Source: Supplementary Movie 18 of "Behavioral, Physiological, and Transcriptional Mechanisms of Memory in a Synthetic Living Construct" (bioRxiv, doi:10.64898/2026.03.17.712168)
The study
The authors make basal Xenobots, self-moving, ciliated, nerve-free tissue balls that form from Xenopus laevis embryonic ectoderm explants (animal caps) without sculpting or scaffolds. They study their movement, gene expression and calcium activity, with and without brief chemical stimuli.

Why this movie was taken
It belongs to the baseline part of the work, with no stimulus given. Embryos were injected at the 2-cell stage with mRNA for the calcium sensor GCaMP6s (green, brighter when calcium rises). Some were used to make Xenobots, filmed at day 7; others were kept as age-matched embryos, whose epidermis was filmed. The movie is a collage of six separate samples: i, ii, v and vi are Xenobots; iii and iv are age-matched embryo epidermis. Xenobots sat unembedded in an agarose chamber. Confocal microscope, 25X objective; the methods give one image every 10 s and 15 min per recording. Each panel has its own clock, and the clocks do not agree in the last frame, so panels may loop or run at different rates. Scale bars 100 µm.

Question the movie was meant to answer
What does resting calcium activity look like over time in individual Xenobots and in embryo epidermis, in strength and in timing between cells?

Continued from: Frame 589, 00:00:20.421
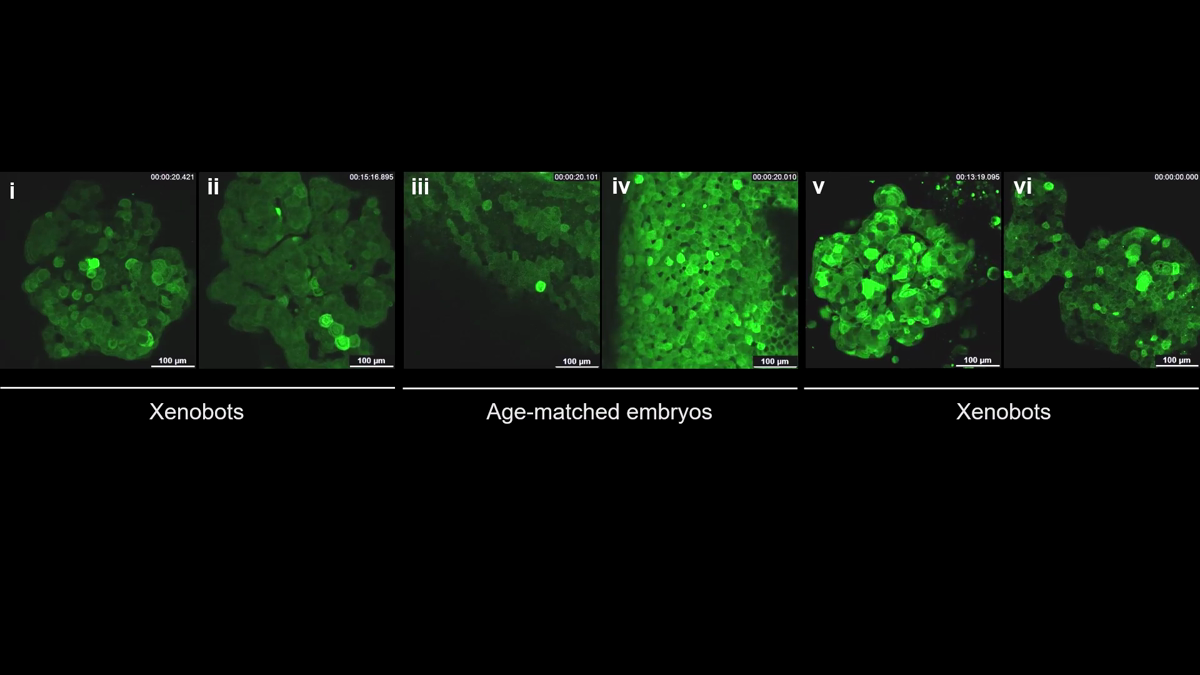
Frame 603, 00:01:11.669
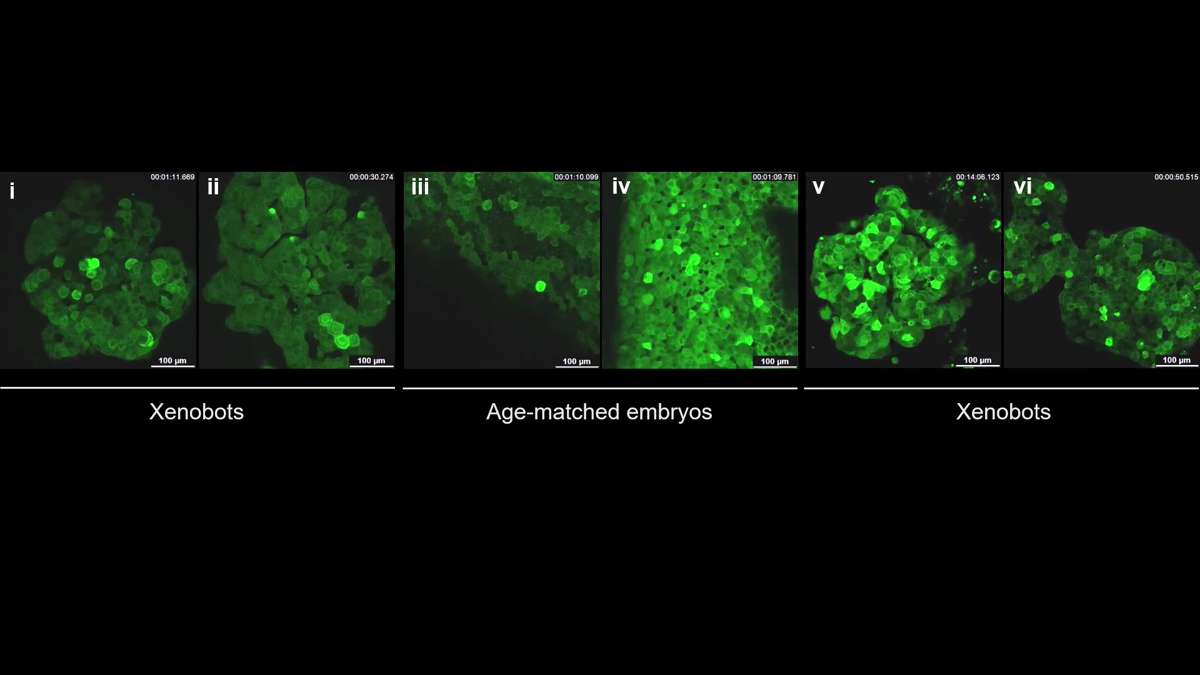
Xenobot ii is producing brief, single-cell calcium rises. After its recording restarts, a ring-shaped cell on the upper-left lobe is lit at 0:00 and gone by 0:20. A right-hand cell is then lit at 0:20 and dims by 0:30, as a separate upper-right cell switches on within one imaging interval. Their neighbours stay dim, so these look like independent channel opening or store release, cleared within about 10–20 s, with little effective coupling.

Ii's bright chain can now be read better. Over the previous run its upper and lowest cells grew steadily brighter over 15 minutes while the cell between them faded only about as much as the whole tissue. Bleaching cannot brighten a cell, and the chain stayed in place, so calcium probably climbed slowly in those two, on top of strong sensor expression; a focus change could contribute.

In vi, one lower cell and a small group above it are both lit by about 0:40; by 0:50 the lower cell is weaker and the group stronger. Overlap like this could reflect shared ATP or chance, and no order of firing can be read. Epidermis iii lights one small cell by 1:10, while v and iv keep exchanging active cells.

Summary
Resting Xenopus ectoderm, reshaped into Xenobots or left as embryo epidermis, makes local calcium rises without nerves or stimulus. GCaMP6s shows individual cells raising cytosolic calcium, probably by channel opening or store release, and then clearing it by pumping. In epidermis iv most rises last a single 10 s image; a group lit at 13:06 is gone by 13:26. Xenobot v mixes brief rises with signals lasting minutes: the patch left of its cleft collapses by 3:45, a narrow wedge within it relights by 3:55, and the adjoining cell returns at 7:21. Cells below v's upper bud light stepwise from 14:25 to 15:02. In vi, most cells fire at least once, an edge cell fires at 1:21 and again at 10:57, and the central patch triples in area for about 20 s at 3:52. Xenobot i is sparser, but one rounded cell fires at 1:32, 4:06 and 11:58. Xenobot ii shows single-cell flashes and two slower group rises on opposite sides of its upper lobe, at 6:06–7:07 and 11:22–13:24. Epidermis iii shows weak, brief flashes, and its brightest cell dims and recovers twice. Neighbouring cells often differ sharply, so any coupling is weak or selective. Blackouts and returns to zero are recordings ending or restarting.

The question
The movie answers this partly. Resting activity is local, irregular and mostly uncoordinated: no panel's average brightness steps by more than about 4% between images, whereas another Xenobot recording from the same study brightens as a whole by about 65%, so such an event would have been visible. Relative to each patch's own baseline, the share of tissue that brightens by over half at least once is about 10% in i, 15% in ii, 18% in iii, 54% in iv, 82% in vi and 95% in v. Xenobots thus bracket the two epidermal fields. Sensor dose, saturation and, in v, a slow drift of about 20 µm make these shares approximate, and absolute calcium cannot be compared. Rises typically last one image in iii and iv, about 20 s in v and vi and 30 s in i and ii. In timing, activity is uncorrelated beyond about 30 µm, one or two cells, in iii, iv, v and vi; ii alone shows clear grouping to about 45 µm or more. Imaging every 10 s would miss fast spread. Four Xenobots and two fields, chosen partly as extremes, cannot establish a difference between the groups.

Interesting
1. Particular cells reactivate: the rounded and right-hand cells in i, the edge cell in vi and v's wedge. Recurrence is fairly certain; the cause is a guess. In younger Xenopus epidermis, transients of about 20 s are cell-autonomous, usually repeat, and occur mostly in multiciliated cells [PMC12274442; PMC11942550], so the repeaters might be such cells. Imaging at 1 s or faster, with a co-expressed reference dye, followed by staining for cell type, would test it.

2. Xenobot v combines the densest activity with many loose, probably shed, rounded cells nearby. Damaged cells may release ATP that excites the tissue, or strong sensor expression may simply make v look more active. Vi is nearly as active with few loose cells in view, which weakens the first idea. Confidence is low. Washing, apyrase or purinergic blockers, and viability dyes would separate these.

3. The brightest cell in iii stays bright for minutes, loses about a third of its signal for roughly a minute around 7:10 and 13:30, and recovers each time, while its surroundings do not change. It therefore probably holds high calcium and intermittently clears it, rather than only carrying more sensor or dying. The dips are clear; their cause is not, and a focus shift of that one cell is the main alternative. Other steady cells, such as i's cluster, sit at the display limit, so dips there would be hidden. A ratiometric sensor, a cell-death marker and calcium chelation would decide.

